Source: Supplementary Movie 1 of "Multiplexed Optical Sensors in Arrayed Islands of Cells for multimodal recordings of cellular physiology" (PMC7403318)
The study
The authors print lentiviruses encoding different fluorescent sensors as a microarray, so neighbouring islands of cells in one dish each express a different sensor and are recorded together.

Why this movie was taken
It shows nine selected sensors in living HEK293 cells during metabolic and redox challenges, at 37 °C. Each label (plasmid number, quantity) covers a pair of islands with the same sensor: cytosolic pH, ER and mitochondrial glutathione redox, cytosolic, mitochondrial and ER calcium, cytosolic ATP (ATP/ADP), NADH (NADH/NAD+) and chloride. Colour is fractional signal change, ΔS/S0, not raw brightness: yellow up to +1, teal 0, dark blue down to −1. Background is subtracted and areas without fluorescent cells are masked; offset and scale were adjusted per island. Perfused solutions, named bottom left, include imaging buffer, buffer without sugar or pyruvate, the same plus oligomycin, rotenone and iodoacetic acid, then caffeine, hydrogen peroxide and DTT. Clock bottom right, 0 to 54 min. Islands are about 0.3 mm wide; no scale bar.

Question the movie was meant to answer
How does each sensor's signal change with each solution, and how alike are cells within an island and between paired islands?

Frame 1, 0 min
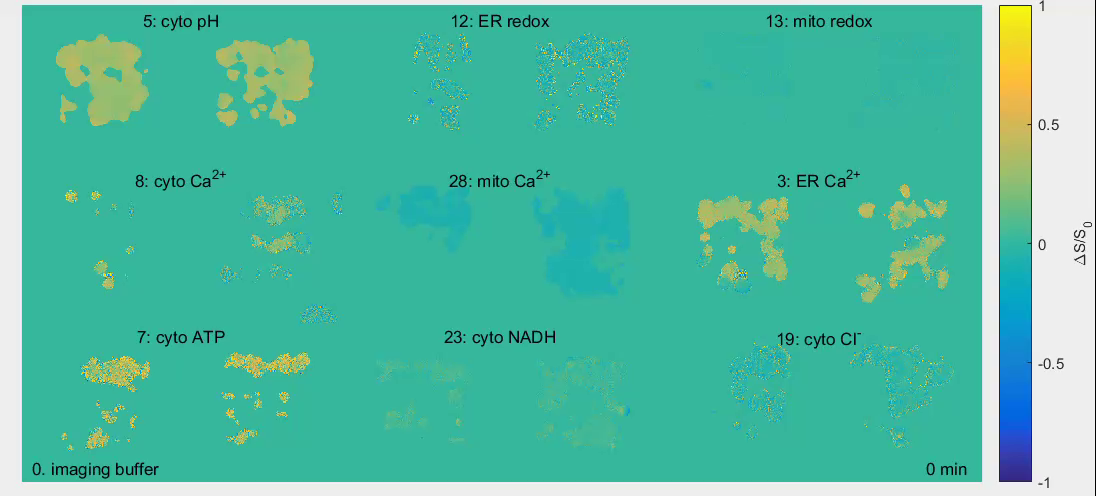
HEK293 cells in this dish share one bath, but each pair of islands expresses a different sensor, so one culture reports on linked parts of cell physiology. Glycolysis and mitochondrial respiration make the ATP that keeps SERCA loading calcium into the ER, the plasma membrane pumps holding cytosolic calcium low, and pH and chloride gradients in place. NADH links glycolysis to respiration, while glutathione is normally kept much more reduced in mitochondria than in the ER. Removing sugar and pyruvate will test fuel reserves; oligomycin, rotenone and iodoacetic acid will then block ATP synthase, complex I and GAPDH. Caffeine will test calcium release, although HEK293 cells often have few ryanodine receptors, and peroxide and DTT will push thiols both ways.

The cells are now in imaging buffer and probably fuelled, though one frame cannot show whether they are steady. Cytosolic pH, ATP and ER calcium signals sit near +0.3, as do the brighter cytosolic calcium cells; mitochondrial calcium is slightly below zero, and mitochondrial redox and NADH are near it. Because offsets were set per island, these are starting points, not concentrations to compare between sensors. Paired islands broadly agree, and the pH islands are nearly uniform. The pixel-scale scatter in ER redox, chloride and the sparsely expressed cytosolic calcium sensor is probably weak-signal noise rather than differences between cells.

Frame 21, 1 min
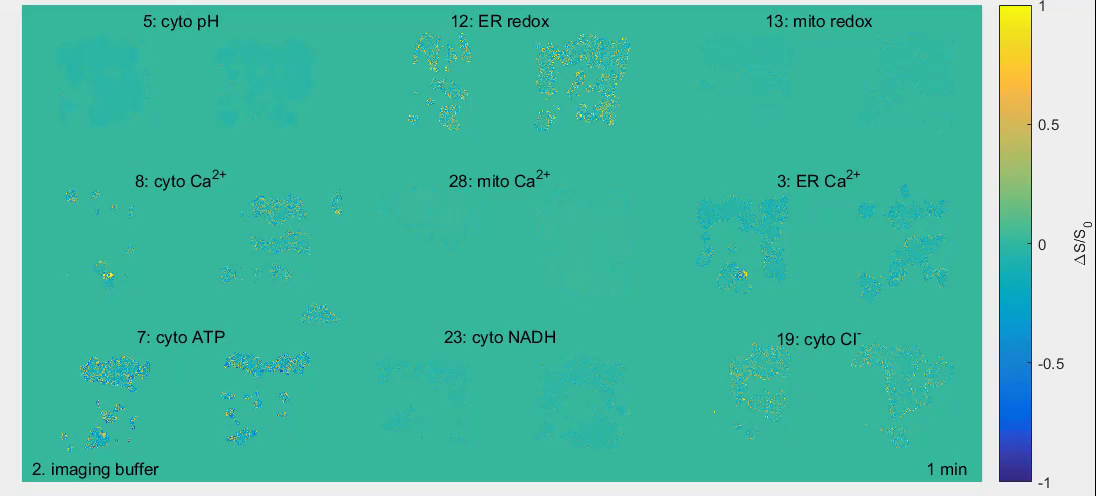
The cells, or their sensors, are still settling in unchanged imaging buffer. Cytosolic pH and ER calcium signals fall from about +0.3 to +0.1 within the first ten seconds, then drift slightly below zero; ATP stays high longer before falling below it. Mitochondrial calcium climbs to zero, NADH slips just below it, and mitochondrial redox barely moves.

A real energy failure is unlikely. Nothing has been withdrawn or blocked, and ER calcium loss by release should raise cytosolic calcium, yet that signal falls in the cells that began high. Several sensors cross zero almost together, probably because S0 was set near this time.

The cells may be adjusting to perfusion, with slight acidification that also perturbs pH-sensitive fluorescent proteins; bleaching or light-driven sensor changes could add to the drift. Paired islands move alike, so the cause is shared rather than local. ER redox and chloride hardly move within their scatter.

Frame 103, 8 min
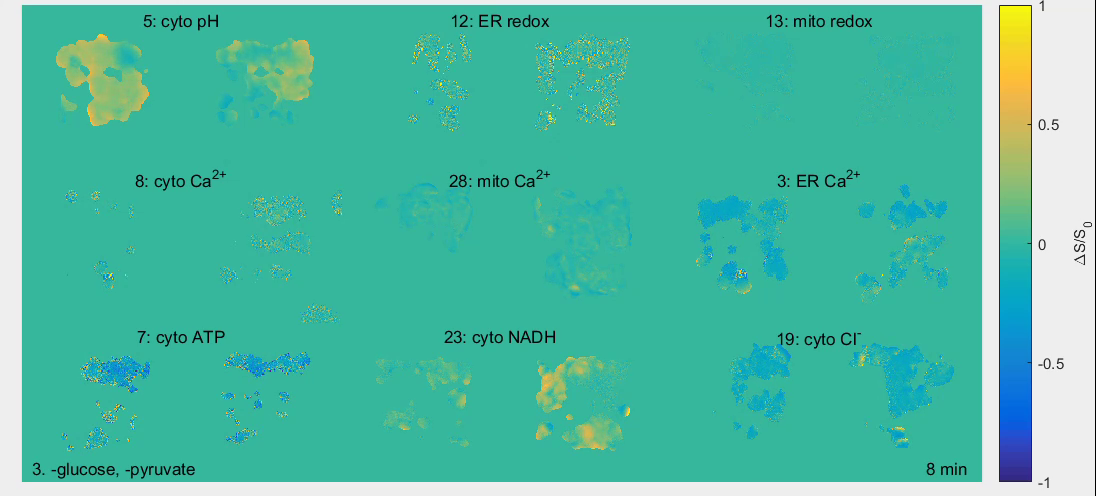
Withdrawing sugar and pyruvate reverses an acid drift that the cells were already in. Still in imaging buffer, cytosolic pH falls to about −0.2, ATP/ADP to about −0.4 and ER calcium to −0.2, while mitochondrial calcium and chloride rise to about +0.1. These changes belong to the fuelled state and turn at the 2 min 40 s switch. Within about half a minute NADH starts to climb, peaking at 6-7 min (medians +0.2 left, +0.35 right) and easing by 8 min. Over the same minutes pH rises above zero, chloride falls below it and mitochondrial calcium returns to zero.

Without pyruvate, lactate dehydrogenase probably runs toward lactate oxidation, making NADH; in HepG2 cells the outside lactate-to-pyruvate ratio sets cytosolic NADH (PMC7902596). As lactate and glycolytic intermediates run down, NADH falls. Less lactic acid production and MCT export of lactate with protons could explain the alkalinisation. Chloride mirrors pH inversely, so much of its change may be pH sensitivity of the sensor.

ATP/ADP also recovers with pH, to about −0.2, so fuel withdrawal brings no visible energy loss. ER calcium changes little in most cells after the switch. Mitochondrial redox barely changes. Responses are uneven: NADH rises in patches, and pH recovers from separate foci, sooner in the left island (+0.24 against +0.11), suggesting differing local reserves or buffering.

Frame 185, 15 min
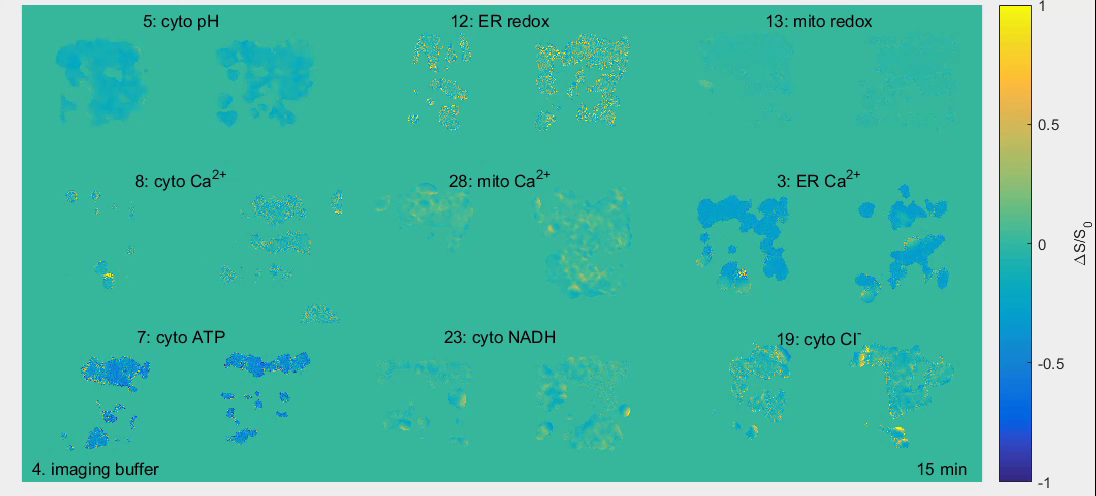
Returning sugar and pyruvate lets the cells restart lactic acid production and take up pyruvate with protons, which probably explains why cytosolic pH falls below zero within about two minutes. A brief alkaline step comes first: pH jumps from about +0.2 to +0.4 throughout both islands within ten seconds of the switch. Glycolysis should not cause that, so the solution change itself is a likelier source. Before the return, NADH had mostly decayed from its peak, as expected if lactate was running out, and it slips a little further once pyruvate is back to oxidise it.

ATP/ADP, cytosolic calcium and ER calcium rise with the pH step and fall with it, while chloride and mitochondrial calcium move oppositely. ATP/ADP had crept almost back to zero by the end of the fuel-free period and drops to about −0.4 once fuel returns. A signal that is lower in refuelled cells argues against energy failure during withdrawal and suggests that sensor pH sensitivity dominates. Mitochondrial redox stays flat, so these swings spare its thiols. Lagging pH cells had largely caught up before the switch, and the step and fall are nearly synchronous in both islands, so their earlier unevenness was mainly timing.

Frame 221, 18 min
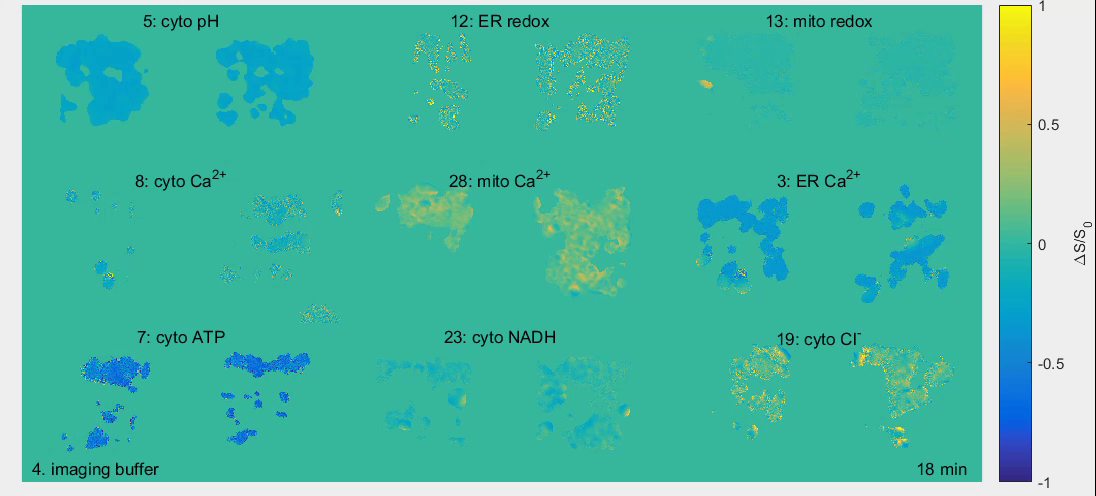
The cells continue into a refuelled, more acidic state. Cytosolic pH falls quickly to about −0.18 at 16 min, then more slowly to −0.27; patches that lagged at 15 min catch up, so neighbours differed in timing rather than endpoint. Renewed glycolytic acid production probably sustains this. The cells' NADH slips just below zero, and its remaining high patches shrink, as expected if pyruvate is reoxidising NADH through lactate dehydrogenase.

Mitochondrial calcium keeps rising to about +0.12 while pH slows. Fuelled respiration could strengthen membrane potential and drive uptake, but cytosolic calcium does not rise and acid-sensitive fluorescence remains possible. Chloride climbs to about +0.08 and ATP/ADP sinks to about −0.6, again mirroring and tracking pH, so neither proves chloride entry or energy loss. ER calcium stays low.

Both mitochondrial redox islands remain flat, except one small patch beside the left island that climbs to about +0.35. The same patch rose to +0.2 when the cells were acid at 3 min and fell below zero while they were alkaline, so it follows pH inversely. That makes a weak, pH-driven signal likelier than oxidised thiols in a stressed cell.

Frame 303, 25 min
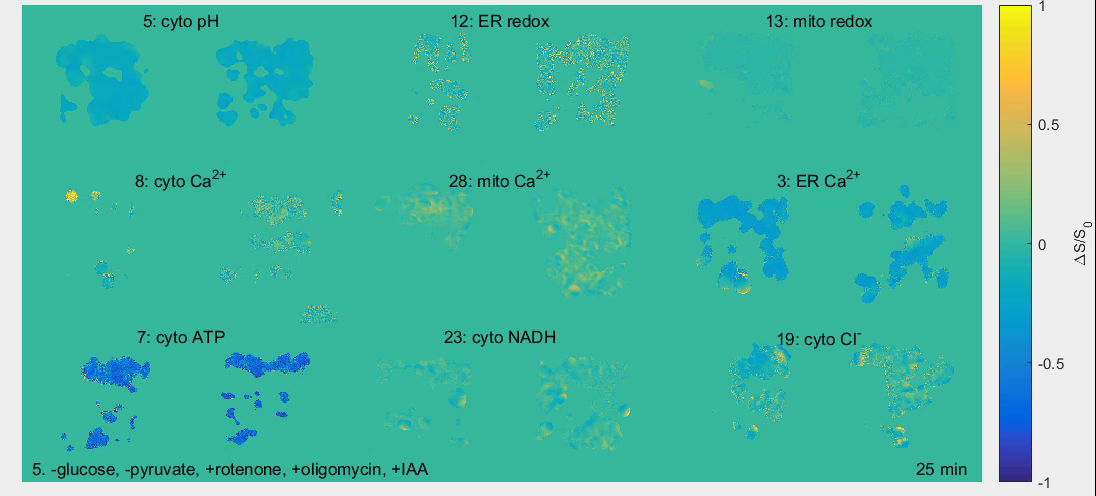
Blocking respiration and glycolysis pushes the cells toward energy failure after a nearly steady refuelled phase. Within two and a half minutes of the switch, mitochondrial calcium signal falls from about +0.18 to +0.04, most of it before cytosolic pH moves from about −0.3 to −0.2. The fall is far steeper per unit of pH than in the first withdrawal. Rotenone stops complex I pumping and oligomycin prevents ATP synthase running backward, so lost membrane potential probably weakens calcium uptake, though a change in matrix pH could also affect the sensor.

ATP/ADP no longer follows pH upward: it stays near −0.6 to −0.7, against about −0.45 when pH passed the same value during refuelling, so real energy loss is now credible. Cytosolic calcium begins rising at about 24.5 min. It jumps in a few isolated cells and rises modestly across the paired island, while others stay low; calcium pumps may be failing unevenly. ER calcium stays low, revealing no obvious store release.

NADH climbs back to zero, consistent with pyruvate withdrawal, despite GAPDH inhibition. Chloride falls as early as mitochondrial calcium, ahead of pH, so pH alone explains it less well than before. The high mitochondrial redox patch reverses with pH.

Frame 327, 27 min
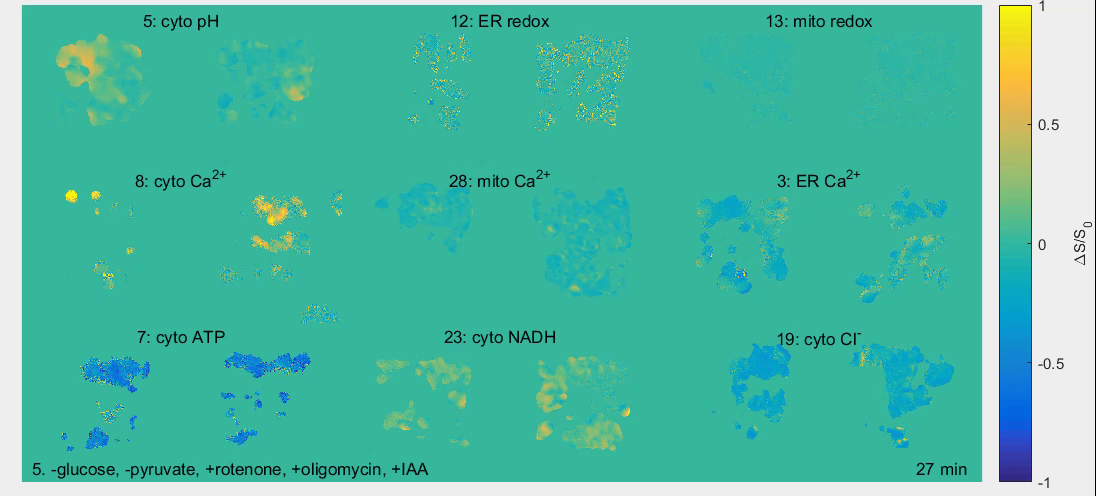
The cells enter a strong alkaline phase, much as after the first fuel withdrawal, while their calcium handling changes further. Cytosolic calcium climbs first, reaching about +0.5 to +1 in the densest right-hand clusters and two isolated left-hand cells, while a larger left cluster barely responds. Cytosolic pH then rises toward +0.4, but only in patches that spread from a focus on opposite sides of the two islands. One advancing solution front would not do that, so local differences in buffering or lactate stores fit better. With glycolytic acid production starved and IAA-blocked, lactate leaving with protons probably drives it.

NADH rises to about +0.1. GAPDH should be blocked, so lactate oxidation is a likelier source, with rotenone slowing disposal through mitochondrial shuttles.

Mitochondrial calcium falls to about −0.07 as cytosolic calcium rises, fitting weakened uptake. ER calcium climbs from about −0.3 to −0.1 rather than emptying, so plasma-membrane entry or failing extrusion fits better than store release, although pH could lift both sensors. ATP/ADP creeps up to about −0.5, as pH sensitivity would predict, but remains about 0.2 below its value at neutral signal pH during the first refuelling, so energy loss is still credible. Chloride falls inversely; mitochondrial redox stays flat.

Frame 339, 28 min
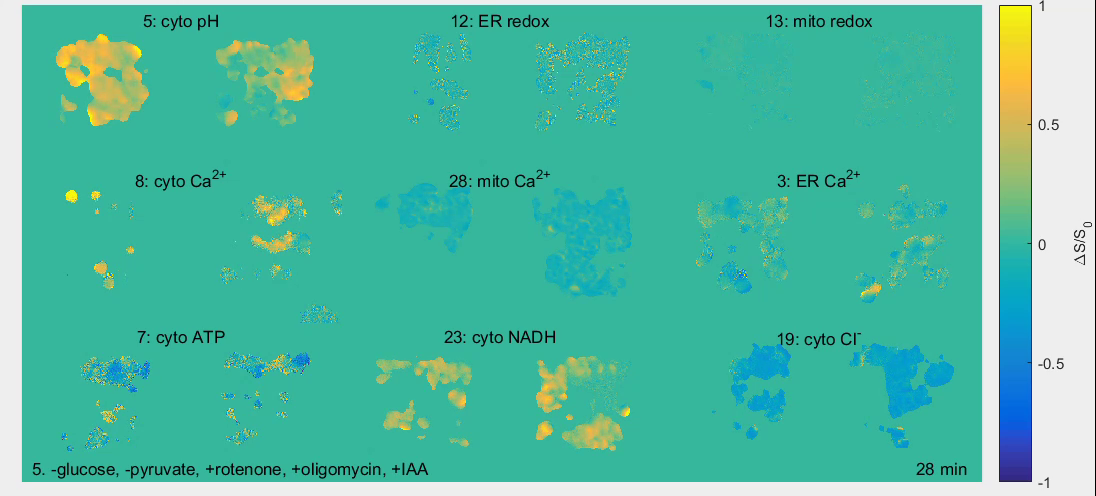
The alkaline rise now spreads through nearly the whole left pH island, to between about +0.3 and +0.7, while the right follows to a median near +0.27 and a small pocket stays near zero. This repeats the lag seen earlier, so a local difference in buffering or reserves still fits. The cells' NADH climbs from about +0.1 to +0.3; alkalinity itself probably helps, because lactate dehydrogenase releases a proton when it turns lactate into pyruvate and NADH.

The upper dense cytosolic calcium cluster holds at its plateau as pH keeps rising, so its elevation is unlikely to be purely a pH effect. Slower cells rise now, most clearly the larger left cluster, perhaps as their pumps fail later. Mitochondrial calcium stays slightly below zero.

ATP/ADP rises from about −0.5 to a scattered signal near zero with synthesis blocked, so this is probably sensor pH sensitivity masking energy loss. ER calcium likewise climbs to about zero, though SERCA should be short of ATP; it therefore says little for or against store release. Chloride falls a little further, and mitochondrial redox stays flat.

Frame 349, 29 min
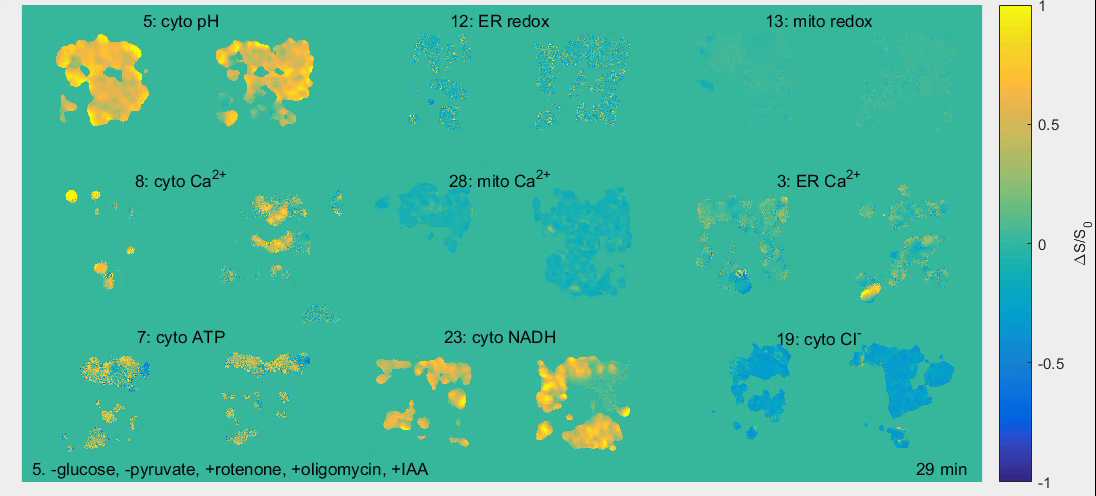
The alkaline phase is now approaching its ceiling in most cells. The left pH island slows as it reaches about +0.6, while the right island catches up patch by patch to about +0.5, and even its slow lower pocket starts to climb. The paired islands are converging again, which favours a local delay, perhaps from buffering or lactate stores, over a lasting difference between cells.

The cells' NADH keeps rising steeply, from about +0.3 to +0.5, as pH slows in the left island. A more reduced cytosol is therefore likely, probably because lactate oxidation still outpaces NADH disposal with complex I blocked.

ATP/ADP also swings fast, from near zero to a scattered positive signal of about +0.2, with a few lagging cells at the edge of each island. Cells with synthesis blocked should not regain ATP, so sensor pH sensitivity is the best explanation, and any true energy loss is hidden here.

The early cytosolic calcium clusters hold their plateau while the late left cluster keeps rising, so cells are still losing calcium control one after another. Mitochondrial calcium stays just below zero, and chloride and mitochondrial redox hardly change, so no thiol stress is evident.

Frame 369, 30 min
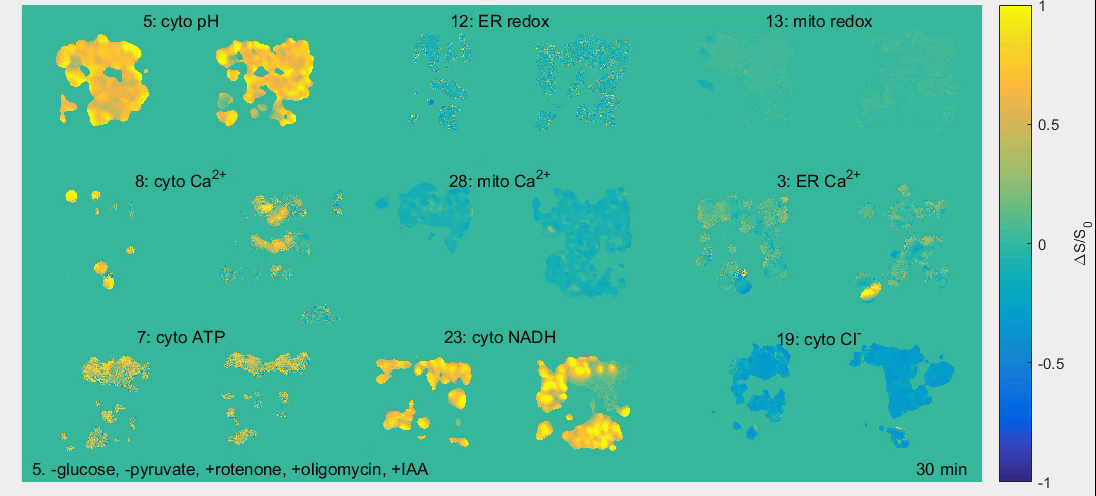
The cells finish most of the alkaline shift, while their cytosolic NADH climbs further, from about +0.5 to +0.7, with the densest clusters nearing the top of the display. Cytosolic pH changes little in the left island (about +0.6 to +0.67), so pH alone explains the NADH rise less well. Continued lactate oxidation with complex I blocked still fits: NADH shows no sign of the decline seen late in the first withdrawal, when respiration could still dispose of it.

Laggards mostly catch up. The right pH island reaches the left at about +0.68, though one small pocket stays well below its neighbours, so convergence is incomplete. The last low ATP/ADP cells at the island edges rise to join the rest near +0.3, the same staggered timing as pH and probably the same pH artefact.

Cytosolic calcium remains high in the early clusters, suggesting a new balance between entry and weakened extrusion, while the late left cluster still climbs toward it. Mitochondrial calcium, chloride and mitochondrial redox are steady, and ER calcium changes no more than its scatter.

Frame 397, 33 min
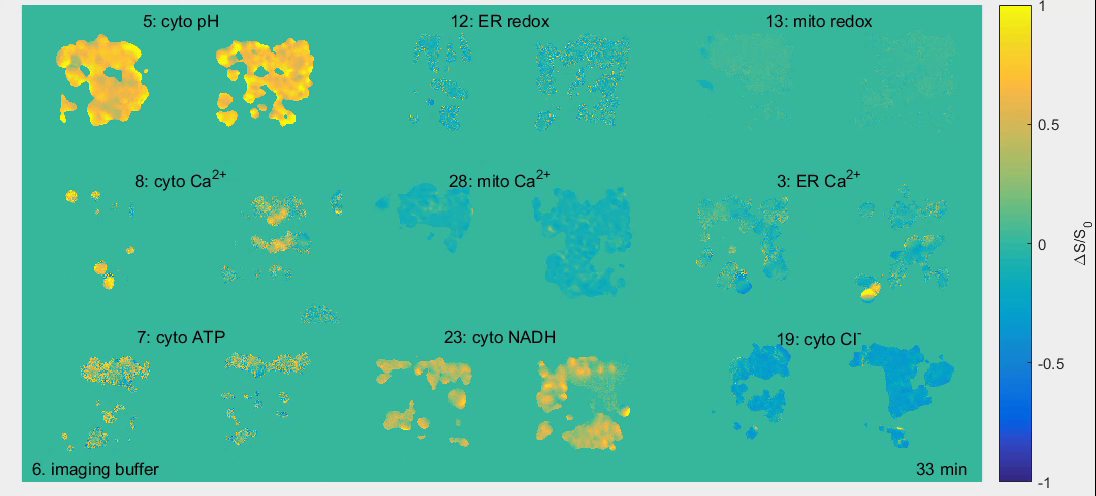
Restored sugar and pyruvate rapidly drain the cells' cytosolic NADH. The signal levels off near +0.7 to +0.75 while the block lasts, then halves to about +0.36 within half a minute of the 32 min 40 s switch, in both islands together. Cytosolic pH stays near +0.65 to +0.7, so this is unlikely to be a pH effect on the sensor. Returning pyruvate probably enters and lactate dehydrogenase uses it to reoxidise NADH, which needs neither respiration nor glycolysis. The last slow pocket in the right pH island has caught up, confirming delay rather than a different endpoint.

ATP/ADP holds at about +0.3 until the switch, then sinks to about +0.2 although pH has barely fallen. ER calcium slips just below zero and cytosolic calcium eases, most clearly in its densest clusters, in the same half minute. Falling cytosolic calcium argues against massive store release and fits renewed extrusion or less entry. Real energy loss could be emerging in the ATP signal, but the pH sensor may be near saturation and hide an early acid change that moves all three. Mitochondrial calcium, chloride and mitochondrial redox hold steady.

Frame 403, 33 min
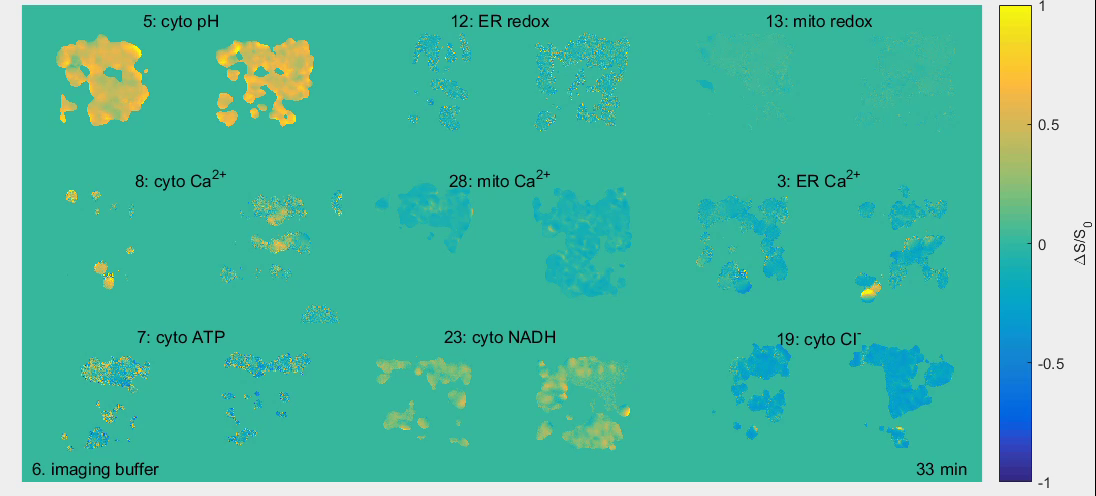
Pyruvate is probably now entering the cells together with protons through MCT carriers, because cytosolic pH starts to fall from about +0.68 to +0.5 while NADH keeps draining, from about +0.36 to +0.16. NADH fell first while pH held, so its loss is not simply a pH effect. Renewed glycolytic acid is a less likely cause, since IAA alkylates GAPDH irreversibly, although an incomplete block would allow some. The left pH island leads the right only slightly, and unlike the first refuelling, this fall follows only a trace of an alkaline step.

ATP/ADP drops to a scattered signal around zero and ER calcium to about −0.1, while the high cytosolic calcium clusters lose more of their elevation. With pH now falling, sensor pH sensitivity can explain part of all three, so they are weak evidence for energy loss. Falling cytosolic calcium again argues against massive ER release.

Chloride only begins to mirror pH, edging up to about −0.25. Mitochondrial calcium and mitochondrial redox barely change.

